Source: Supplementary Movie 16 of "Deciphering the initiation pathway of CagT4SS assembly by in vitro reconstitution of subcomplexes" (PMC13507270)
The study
The authors purify recombinant CagX, CagY and CagM, proteins of the Helicobacter pylori Cag type IV secretion system, and use high-speed atomic force microscopy (HS-AFM) and other methods to study how they come together in vitro. There are no cells in the movie.

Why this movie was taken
It tests a CagM mutant, CagM-DEK (D183E/E184K/E185K, in a charged stretch of the protein). CagX and the PRC-OMCC part of CagY were pre-mixed 1:1 and immobilized on bare mica in buffer; the label calls these "CagXY rings". CagM-DEK (571 nM) was then added. Single panel, no fluorescent marker: colour shows height, from black (0 nm) to white (16.3 nm), as on the bar at right. Intermittent scanning, 1 frame on and 5 off, at 1 s per frame, to reduce disturbance by the tip. The printed clock runs from 0 to 192 s. Scale bar 50 nm. A text label covers part of the opening view.

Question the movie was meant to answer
What happens at and around the immobilized rings over time after the mutant CagM is added?

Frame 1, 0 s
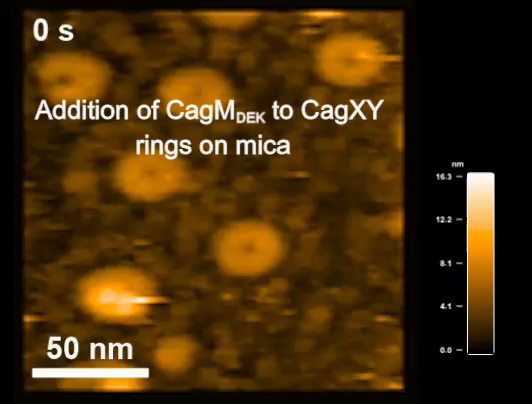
The rings are assemblies of two structural proteins from the Cag type IV secretion system, the machine *H. pylori* uses to deliver the CagA oncoprotein into gastric cells. In the bacterium, CagX and CagY help build the core complex that spans the outer membrane and periplasm, together with CagM, CagT and Cag3. They alone suffice for its periplasmic ring, about 19 nm wide, whereas the surrounding outer membrane cap, about 42 nm wide, also needs CagM (PMC11024343). Here, CagX and the PRC-OMCC part of CagY have formed rings without membrane or other Cag proteins. The experiment asks whether CagM can still act on these rings when three neighbouring charged residues are changed, two of them with reversed charge (E184K, E185K), which could weaken an electrostatic contact.

At 0 s the rings are well separated: several discs, roughly 30 by 21 nm, near 8 nm on the height scale and about 5 nm above the low layer around them. All are stretched along the same axis, so that is more likely scanning than ring shape. The clearest have a small central depression, as expected for subunits closed around a pore. The upper-left ring already has a lower side, its pore running toward the outer edge. One probable ring carries taller material, up to the top of the height scale; its streak suggests something loosely held that the tip drags, and its identity cannot be told from height. A smaller particle without a visible pore may be a partial assembly. The low granular layer between them is probably unassembled CagX and CagY on the mica, though newly arrived CagM cannot be excluded. This frame is the baseline for any CagM-dependent change.

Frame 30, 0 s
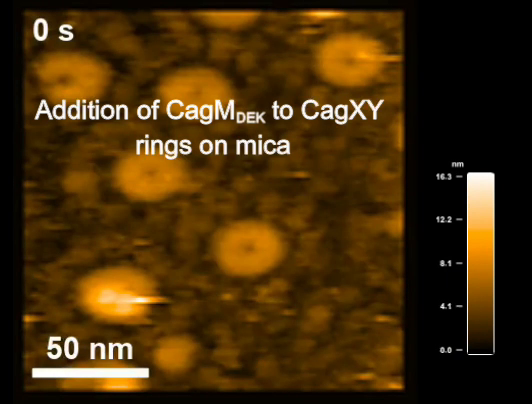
The CagX–CagY rings have not had time to do anything: the clock still reads 0 s, and this is the same scan held on display. Every ring, the tall material on one of them and even its drag streak are identical, and a streak left by loosely held protein would not repeat exactly in a fresh scan. The lack of change therefore says nothing yet about whether the rings are stable or whether CagM-DEK binds them.

The later scans can separate several outcomes. If the mutant still binds, the rings should probably gain height or width, or new particles should settle against their rims or over their pores. If it has lost the contact, the rings should stay as they are while any CagM-DEK adsorbs to the mica between them. Ring loss or breakage would be harder to read, since the tip could also cause it.

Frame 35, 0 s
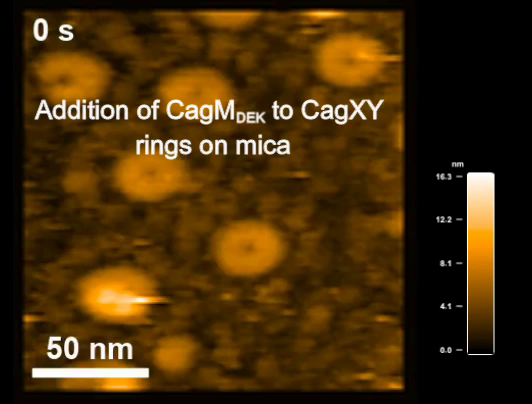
The CagX–CagY rings and the protein between them have still had no time to change: the clock remains at 0 s, and the rings, their central depressions, the tall material on one ring and the drag streaks all repeat exactly, so this is the same opening scan still on display. It is not evidence that the rings are stable, nor that CagM-DEK fails to bind. The first informative comparison will be a scan with a later clock reading.

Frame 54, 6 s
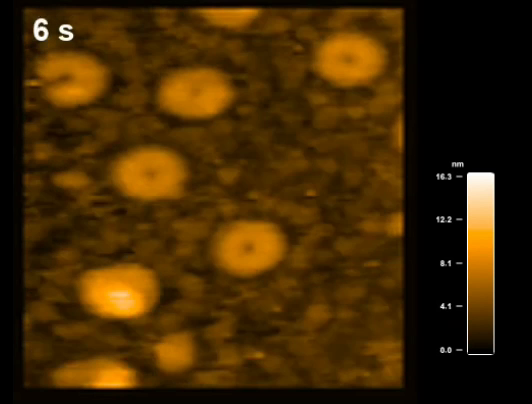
The CagX–CagY rings hold together through the first real interval: each stays in place within about 1 nm, about 30 nm across its long axis and near its starting height, so the contacts between subunits and with the mica outlast 6 s. The pores are, if anything, clearer, and no ring has gained an obvious cap or collar. Six seconds is too short to conclude that CagM-DEK cannot bind, since binding at 571 nM could be slower or add too little height to see.

The low side of the ring nearest the upper left corner, faintly present at 0 s, is now a clearer depression running from its pore to its outer edge. It recurs in a separate scan, so a missing or lower-lying subunit is more likely than a single tip disturbance, though the sharper look may only reflect steadier scanning. The tall material remains on its ring but has changed outline and lost its drag streak, which fits loosely held protein, though steadier tip tracking could contribute.

Between the rings, the low particles have rearranged, so this protein is probably weakly held and mobile. It could be unassembled CagX or CagY, or arriving CagM-DEK.

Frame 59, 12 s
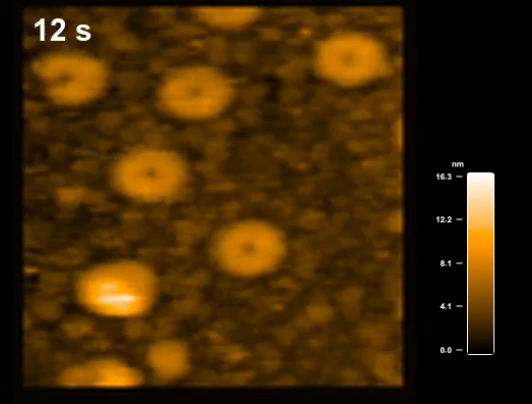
The CagX–CagY rings remain assembled 12 s into the clock, at about the same height and with their pores open, so CagM-DEK has still not visibly capped or enlarged them. The depression from pore to outer edge in the ring nearest the upper left corner recurs in this fresh scan. That makes a single tip disturbance less likely and favours a real weak point, such as a missing or lower-lying subunit, though its origin remains unknown.

The tall material on the lower-left ring stays attached but changes shape, with its highest part now drawn into a streak, so it is still probably flexible or loosely held; the lost streak at 6 s did not mean it had settled. The small poreless particle shifts by several nanometres while most rings barely move, suggesting weaker attachment to mica. Low protein between the rings also rearranges, and small bumps at ring rims come and go, without lasting recruitment.

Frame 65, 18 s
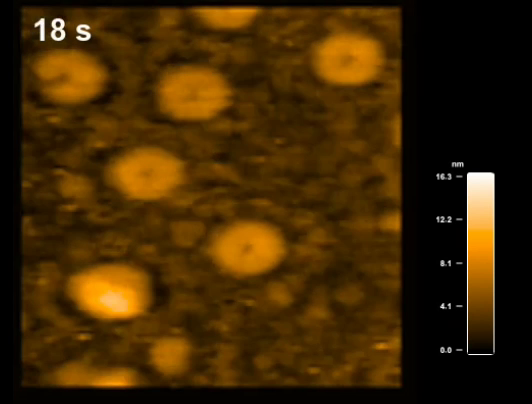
The CagX–CagY rings still show no lasting response to CagM-DEK at 18 s: they keep their number, width and height, and none gains a cap or collar. The bump on the rim of the upper-right ring at 12 s is gone, so whatever touched it there did not stay, if it was bound protein at all. Two pores look shallower, but pore clarity has varied between scans, so this is not evidence that CagM-DEK has filled them.

The open side of the upper-left ring is present again, as in every scan so far, strengthening the case for a stable local defect that is neither spreading nor being repaired.

The tall material is again a compact, lower mound, still on its ring. This back-and-forth fits a flexible, tethered mass, perhaps excess or misfolded protein, better than steady growth by CagM-DEK. The low protein between the rings has rearranged again, without building up into new rings.

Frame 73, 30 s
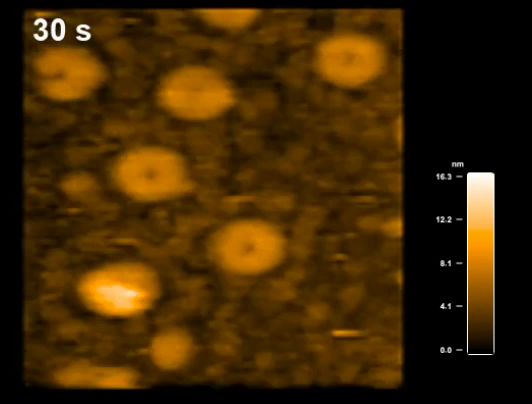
The CagX–CagY rings still keep their closed form and show no general response to CagM-DEK by 30 s: none is lost, and none gains a cap or a complete collar. The clearest pores remain open, and the upper-left ring keeps its open side, so the defect is neither spreading nor being repaired.

One local change deserves watching. The ring left of centre shows ragged, streaked material on its right flank at 24 s, then a small bump on the lower right rim at 30 s. This could be protein beginning to lodge there, either CagM-DEK or loose CagX/CagY, but a speck on the rim of the ring below it at 24 s is already gone, so such contacts can be brief.

Short streaks in new places between the rings probably mark weakly held molecules pushed or released during the scan. The poreless particle shifts slightly and looks rounder without gaining a pore, while the tall mass again changes shape on its ring.

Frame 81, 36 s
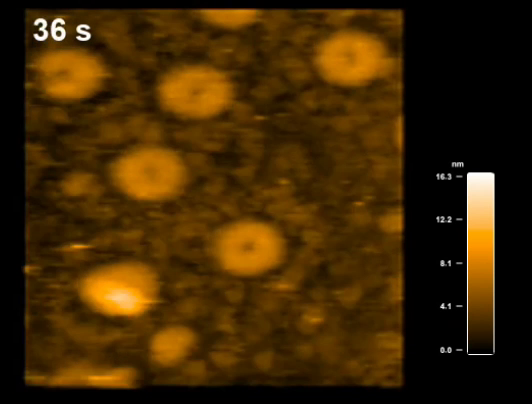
The CagX–CagY rings still do not recruit CagM-DEK in any lasting way by 36 s. The bump on the rim of the ring left of centre, which might have been protein starting to lodge there, is gone, and the rim is smooth again. It was therefore a brief contact or a tip effect, not the first step of a collar. A faint extension now sits on the right flank of the upper-right ring and needs the same test of persistence.

The upper-left ring's open side is shallower, with its outer rim almost continuous. A flexible or partly raised subunit could explain this better than a permanently missing one, though scan-to-scan variation could too. The pore of the upper-centre ring is visible again, so its shallow look at 30 s was not stable filling.

Between the rings, small particles several nanometres across stand out in new places, consistent with mobile, weakly adsorbed protein, possibly including CagM-DEK. The tall mass shifts again but stays on its ring.

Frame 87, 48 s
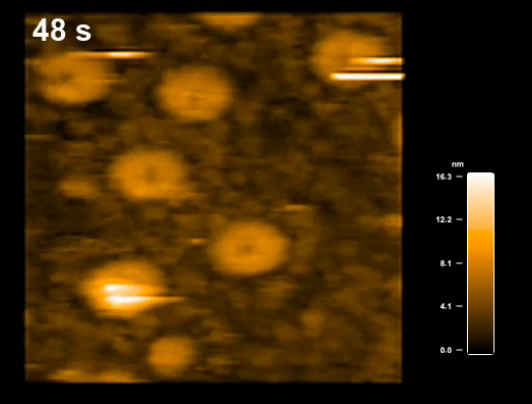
The CagX–CagY rings remain closed at 48 s, apart from the defect in the upper-left one, and none has gained a stable cap or collar that would show CagM-DEK binding. The faint extension on the upper-right ring was gone by 42 s. That ring is now crossed by streaks reaching the top of the height scale, but they span only a few scan lines, so they probably mark loose protein caught or dragged by the tip, not a bound layer.

The ring left of centre has a ragged right flank at 42 s and a lower-right bump at 48 s, much as it did at 24 and 30 s. My earlier dismissal of this as one brief contact was too strong: the site may be a flexible subunit or a sticky patch visited repeatedly by CagM-DEK or loose CagX/CagY.

The upper-left ring's open side stays shallow at 42 and 48 s, as at 36 s, but is still clearly lower than the rim of a closed ring. The weak point is therefore partly filled or less well resolved, not repaired; a subunit that can rise and fall would fit. The tall mass is dragged into streaks again but stays on its ring, while the poreless particle shifts several nanometres, still weakly anchored.

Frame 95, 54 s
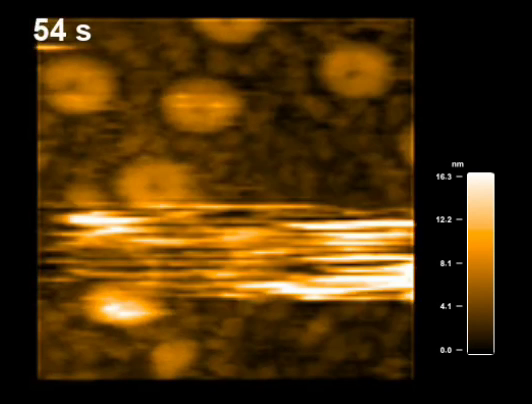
The CagX–CagY rings that can be read at 54 s remain closed and unenlarged, so CagM-DEK still shows no stable binding. The upper-right ring is smooth-rimmed again with an open pore, which confirms that the tall streaks at 48 s were a passing disturbance, probably loose protein, rather than a bound layer. A thin raised line crosses the upper-centre ring and needs the same test of persistence.

The tall, full-width streaks across the lower middle are not a protein layer: they start and stop abruptly along the scan lines, and ordinary low protein lies on either side. The tip probably lost stable tracking for part of this scan, perhaps by catching a loose aggregate. They hide the ring right of centre, whose fate is unknown until the next scan, and the sticky or flexible site on the ring left of centre cannot be judged. The tall mass remains on the lower-left ring, and the poreless particle changes outline again, still without a pore.

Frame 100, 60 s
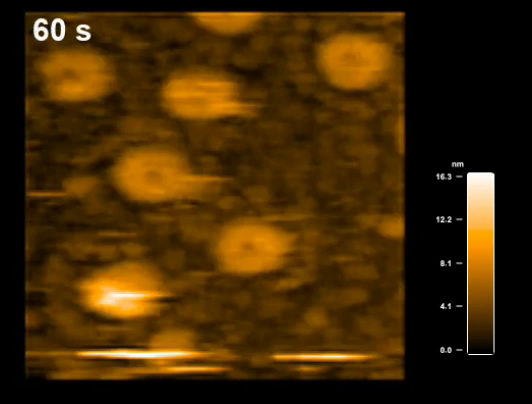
The CagX–CagY ring right of centre survived the disturbance that hid it at 54 s: it is back with a closed rim, an open pore and its usual height. The burst of tall streaks therefore neither broke this ring nor left a layer on it, and its subunit contacts evidently withstand such a disturbance. No ring is lost, and none has gained a cap or collar from CagM-DEK by 60 s.

The ring left of centre again has a ragged right flank, as at 24 and 42 s, but now the upper-centre ring trails similar material and the ring right of centre has a small spur, all on the same side. This shared direction weakens my idea of a special sticky patch on one ring; the tip dragging loose protein or tracking the falling edge poorly is at least as likely. The upper-centre ring's surface is still streaked, so its pore cannot be judged.

New tall streaks near the poreless particle are only a few scan lines thick, probably another passing disturbance.

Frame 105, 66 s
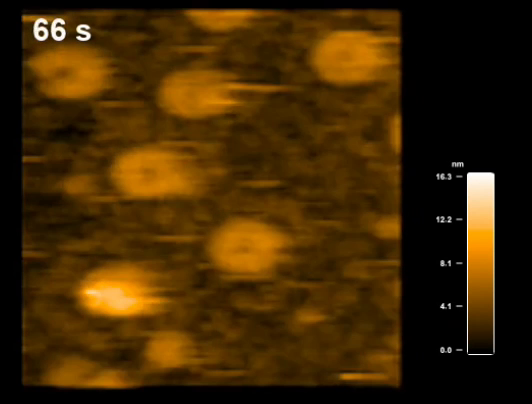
The CagX–CagY rings remain closed and near their starting height at 66 s, so CagM-DEK has still not produced a stable cap or collar. The tall streaks over the poreless particle are gone and the particle is intact beneath them, supporting a passing disturbance, probably from loose protein, rather than a deposited layer.

Material on the right flank of the upper-centre ring persists, and the upper-right ring and the ring left of centre are now also blurred or streaked on that side. Real recruitment should not favour one direction on separate rings, so tip drag or poor tracking of the falling edge explains this better, although protein lodged on the upper-centre ring is not excluded.

The tall mass has changed from a sharp streak to a broader, lower mound on its ring, still fitting a flexible, tethered body. The material at the lower edge is not new assembly: protein has lain there, cut by the scan border, since 0 s, and streaks covered it at 60 s.

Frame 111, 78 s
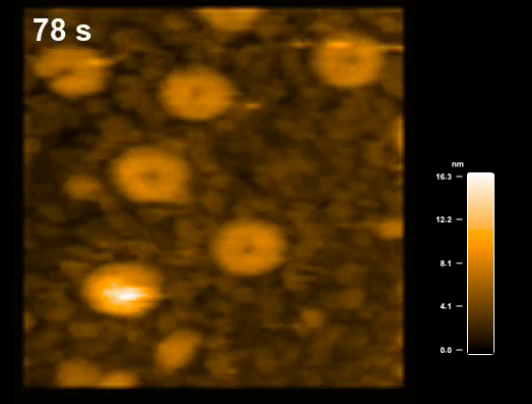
The CagX–CagY rings withstand another large disturbance and still show no stable cap or collar from CagM-DEK at 78 s. At 72 s tall, erratic streaks hid the upper rings, but all are back at their usual height, so the tip probably lost tracking, perhaps on a loose aggregate. The upper-centre ring is now smooth-rimmed with a visible pore, so the material on its right flank was not stably lodged protein. The other one-sided blurring has also largely cleared, supporting tip drag or poor tracking.

The upper-left ring is the exception: its lower edge has moved about 2–3 nm from where it lay at 66 s, while its neighbours stay put. Its cleft is crisper in this scan but no deeper, so the first change is a shift on the mica. This ring is incomplete and lay within the disturbed area at 72 s, so the tip may have pushed it.

The ring left of centre again has a lower-right corner, as at 30 and 48 s, keeping a flexible subunit or transient contact possible. Low particles between the rings stand out more clearly, probably through better tracking; CagM-DEK adsorbing to mica remains possible. The poreless particle is now elongated, and the tall mass has narrowed to a peak on its ring.

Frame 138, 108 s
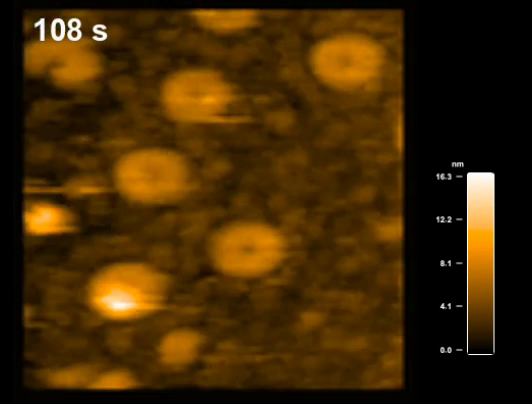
The upper-left CagX–CagY ring opens and slides, while the closed rings still show no stable cap or collar from CagM-DEK by 108 s. At 84 s a tall streak crosses the opening ring and at 90 s a tall spot sits on it. By 90 s its cleft is a wide gap on the lower left, leaving a C-shaped arc that persists through 108 s. Its lower edge moves about 5 nm further, away from neighbours that stay within 1–2 nm. The weak point has probably opened, so I would no longer call this defect stable. The streaks suggest that tip force or protein caught by the tip contributed, and nothing here shows that CagM-DEK did it.

The closed rings keep their number, width and height. The lower-right corner on the ring left of centre recurs through 102 s but is rounded off at 108 s. The upper-right ring has a pointed lower edge from 90 to 102 s that is also gone at 108 s, so neither grew into a collar. Streaks over the upper-centre ring look like renewed tip disturbance.

A compact particle, about 13 nm tall and so well above the rings, appears at the left edge at 108 s, absent at 102 s. It is probably an aggregate that landed or slid into view, of unknown composition, and it sits on mica rather than on a ring.

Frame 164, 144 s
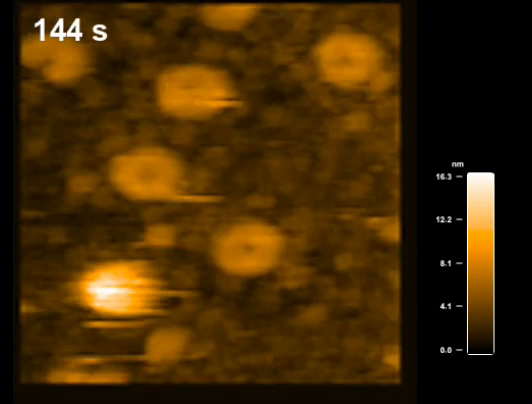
The one ring already loaded with tall material gains more of it, while the other closed CagX–CagY rings stay pore-bearing and uncapped at 144 s. A tall aggregate, probably the one that appeared at 108 s, lies nearer this ring at 114 s, partly back at 120 s, and is gone by 126 s. In that same scan the mass on the ring enlarges: the part above 10 nm grows by roughly half and stays so through 144 s, unlike its earlier flicker. The aggregate probably joined the mass, though nobody sees it dock; it may have detached while the existing material spread or more protein arrived from solution. A second tall particle appears at the right border at 114 s, shrinks from view over the next scans and is gone by 144 s, so loose aggregates are reaching more than one place. Height cannot show whether they contain CagM-DEK, and growth on one already abnormal ring looks more like aggregation than specific recruitment.

At 132 and 138 s the pores of several closed rings look clear and wide together, which a sharper tip would explain better than simultaneous opening. The upper-right ring shows material on its lower right rim at 138 and 144 s, too brief to call binding, and the ring left of centre repeatedly trails material from its lower right side. The upper-left ring keeps its gap without breaking apart.

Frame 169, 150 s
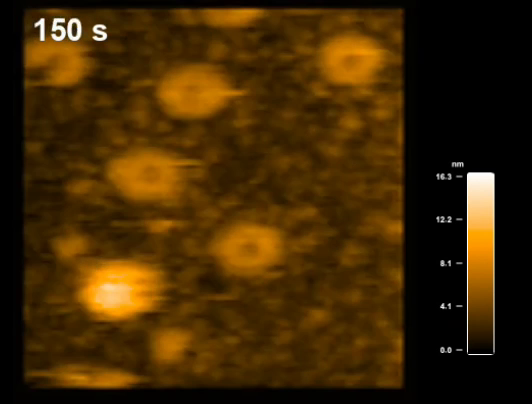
The closed CagX–CagY rings still carry no cap or collar from CagM-DEK at 150 s, and their pores are open, most clearly in the upper-right ring and the ring right of centre. The material on the upper-right ring's lower right rim has gone after two scans, so it was not lasting recruitment. The ring left of centre now trails a thin streak from its upper right instead of its lower right side, which points to tip drag rather than a fixed binding site.

The tall mass stays on its ring, now rounder, less streaked and slightly lower at its peak. The added material has therefore been retained and may be settling into a more compact aggregate, though steadier tracking would also reduce the streaks.

A small particle appears on the mica beside this ring, and low grains stand out everywhere. Mobile protein, possibly CagM-DEK, could be adsorbing there, but this scan is also crisper. The upper-left ring keeps its gap.

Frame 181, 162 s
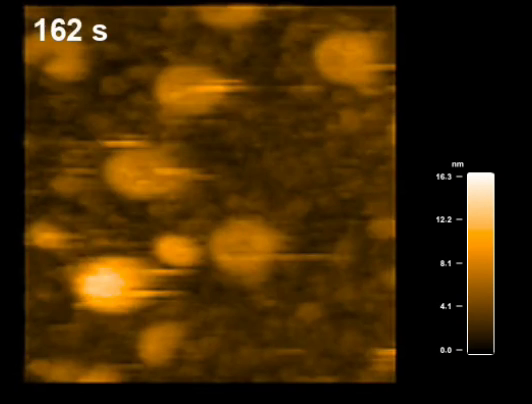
Protein now collects on the mica beside the CagX–CagY rings rather than as a complete collar on them. A compact particle, about 16 nm across and at least as tall as a ring, appears at 162 s between the loaded ring and the ring right of centre, where 156 s shows only low material. It has no visible pore and is probably an aggregate that landed or slid in, or was shed by the tall mass. Its composition is unknown, and one scan cannot show whether it stays. The small particle left of the loaded ring, faint at 156 s, also stands taller.

At 156 s the closed rings are smooth, with visible pores, and uncapped. At 162 s all their pores become shallower together, with streaks trailing the same way. Tip contamination or poorer tracking would explain a simultaneous change most simply, but protein over the pores cannot be dismissed from one scan; the test is whether each pore comes back.

The tall mass becomes sharply peaked at 156 s, then broader and streaked, so my suggestion that it was settling no longer holds. It remains on its ring, still probably flexible.

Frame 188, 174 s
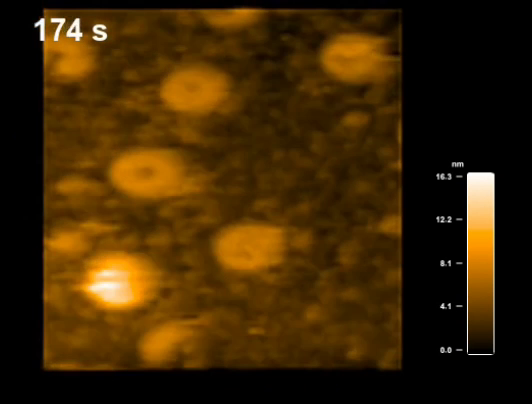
The closed CagX–CagY rings no longer behave alike. The pore of the ring left of centre is clear again at 174 s and that of the upper-centre ring is faintly visible, but the pores of the upper-right ring and the ring right of centre stay shallow at 168 and 174 s, at about half their earlier depth or less. A blunt tip should affect all four, so loose protein or CagM-DEK lying in those two pores, or wear of their upper surface, becomes possible; changing tip quality within a scan is still not excluded. No ring has gained a complete collar.

The compact particle beside the loaded ring does not stay on the mica. At 168 s it is still there, but its upper part is streaked and cut short as though the tip were dragging it, and by 174 s only low material remains. It was therefore weakly held and probably desorbed or was swept away. The mass on the loaded ring reaches the top of the height scale in that same scan, so the particle could have joined it, but the peak is streaked, as in its earlier flicker.

The poreless particle looks notched at 168 s and is a hooked arc around a lower centre at 174 s. This supports a partial, flexible ring, though tip drag could distort it and closure is not seen.

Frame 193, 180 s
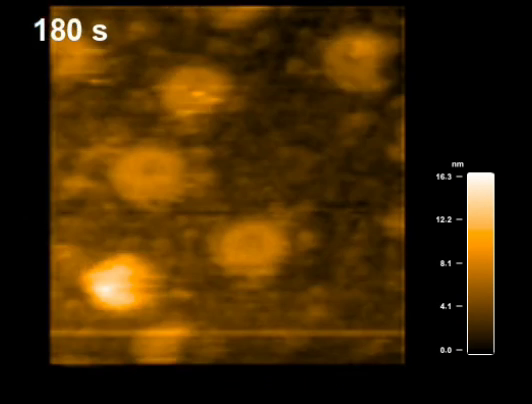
Low protein now fringes the CagX–CagY rings, but it does not form a complete collar. At 180 s a ragged, low skirt surrounds the ring left of centre and, less fully, the ring right of centre, so that both measure about 4–5 nm wider near their base, and a small lobe hangs from the lower edge of the upper-centre ring. Low material also spreads around the loaded ring. This is where bound CagM would be expected, so weak, disordered CagM-DEK contact is possible. The rims turn ragged together, however, and the low layer is raised across that part of the field, so a disturbed tip or an uneven baseline could produce much of it; persistence is the test.

The upper-right ring goes the other way. It has no skirt, its rim is lower than before, its pore is still poorly resolved, and it shows a taller patch near the pore and a notch on its right side. A subunit may have shifted or been lost, or loose protein may have landed, but this needs another scan. The short bright streaks on the upper-centre ring look like protein being dragged.

The tall mass stays on its ring, broader at the top and less streaked. The poreless particle no longer shows its hooked arc, but a tracking jump crosses it, so its partial-ring form is neither confirmed nor excluded. The small particle left of the loaded ring has faded, consistent with weak attachment to mica.

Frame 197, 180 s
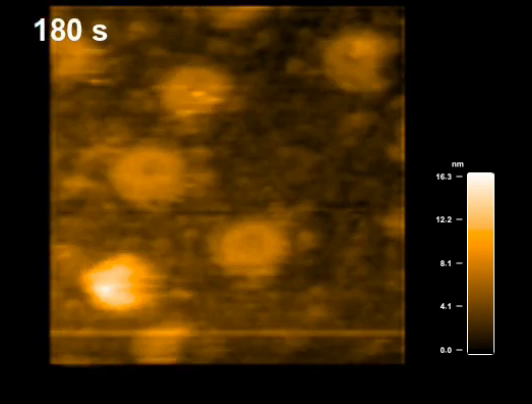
The CagX–CagY rings have had no new time in which to respond: the clock still reads 180 s, and the taller patch and right-side notch on the upper-right ring, the streaks over the upper-centre ring and the tracking jump across the poreless particle all repeat exactly. This is the same scan still on display, so the repetition does not confirm that the upper-right ring has lost a subunit or gained protein, nor does it add evidence that CagM-DEK fails to bind.

A scan with a later clock can decide. If the notch and patch recur while the other rims sharpen again, a local change in that ring becomes likely; if they vanish together with the shared raggedness, a disturbed tip or briefly held protein explains them better.

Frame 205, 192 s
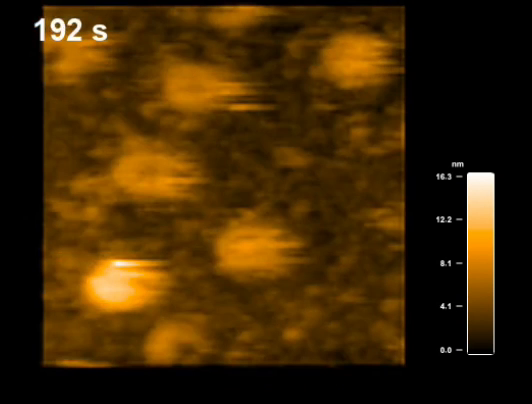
The CagX–CagY rings reach the end of the movie, at 192 s, without a complete, lasting collar from CagM-DEK, but not all are unchanged. At 186 s the ring left of centre is smooth-rimmed around an open pore and at its earlier width, so the skirt at 180 s was not stably attached; ragged material fringes it again at 192 s. In that same crisp scan the other pores stay poorly resolved or filled. The ring right of centre now stands as high in the middle as at its rim, and a small lobe recurs below the upper-centre ring. Protein settled in the pores, surface wear, or local tip drag could explain this, and height cannot say which. The upper-right ring's right flank is still ragged and gapped at 186 s, then higher but streaked at 192 s, so lasting subunit loss is neither shown nor excluded.

The poreless particle, elongated at 186 s, is again a hooked arc around a low centre at 192 s. This recurrence strengthens the case for a flexible partial ring, but it has not closed. The tall mass is still on its ring, rounded and then streaked.

The outcome contrasts with wild-type CagM, added to similar rings in Supplementary Movie 11: there several rings of about 20 nm widen to roughly 25–30 nm from about 25–40 s onward. The charge changes therefore probably weaken CagM's contact with the rings, or of CagM molecules with each other, without proving that binding is absent. Unlabelled CagM-DEK cannot be identified among the shifting low protein.

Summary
CagX and the PRC-OMCC part of CagY form rings without membrane or other Cag proteins, about 30 by 21 nm as imaged and about 5 nm above the surrounding low protein. After CagM-DEK addition, four closed rings stay within a few nanometres of their places, and until 156 s they keep their width, height and pores, while rim bumps come and go. Tall streaks at 54, 60 and 72 s leave no lasting layer. From 162 s the pores of the upper-right ring and the ring right of centre no longer resolve well, and the upper-centre pore fades, while the ring left of centre shows a clear pore at 186 s. A ragged low skirt surrounds some rings at 180 s and has mostly gone by 186 s.

Three objects change more. The upper-left ring, open on one side from 0 s, starts to shift by 78 s and is a wide C-shaped arc by 90 s. A tall aggregate is seen from 108 to 120 s and is gone at 126 s, when the mass on the lower-left ring enlarges; they probably merged, but no docking is seen. The small poreless particle appears as a hooked arc at 174 and 192 s. A compact particle stands beside the loaded ring only at 162–168 s.

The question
After CagM-DEK is added, the closed rings neither disassemble nor gain a complete, lasting collar or new neighbouring ring. With wild-type CagM in Supplementary Movie 11, several rings widen from about 20 to 25–30 nm within roughly 40–50 s; here widths stay near 26 nm on average for about three minutes. The answer is therefore probably that the mutant fails to build a stable outer ring. The scans at 18, 60 and 150 s show it best. It remains partial: pore loss after 162 s and the skirt at 180 s could be weak, disordered CagM-DEK contact, loose protein or a disturbed tip, and CagM-DEK cannot be identified by height. The wild-type rings were smaller, denser and scanned differently, and its CagM dose is not shown in the movie.

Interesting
1. The upper-left ring opens and shifts yet remains an arc while it can be judged; from about 162 s the scan border cuts it. A missing or strained subunit may make one interface weak without unzipping the rest. CagM-DEK need not be the cause: in Supplementary Movie 10 a CagX–CagY ring with no CagM opens into a C and splits under continuous scanning. I am fairly confident of the opening, and tip force probably contributes. Varying the force, with and without CagM-DEK, and counting openings would test this.

2. Pores are lost in some closed rings but not in the ring left of centre, although all share the same scans. Protein may settle in them, or scanning may wear them. Confidence in the difference is moderate, in its cause low. Labelled CagM-DEK, or a buffer-only control scanned equally long, would separate these. The hooked poreless particle, roughly 20 nm across, may similarly be a partial ring rearranging; closure is never seen.

3. One ring holds a flexible mass that enlarges around 126 s and is retained. It could be misfolded protein that nucleates aggregation, or an unusual bound complex. Retention is fairly certain; composition and cause are unknown. Labelled CagM-DEK and aggregate-depleted protein would test this.

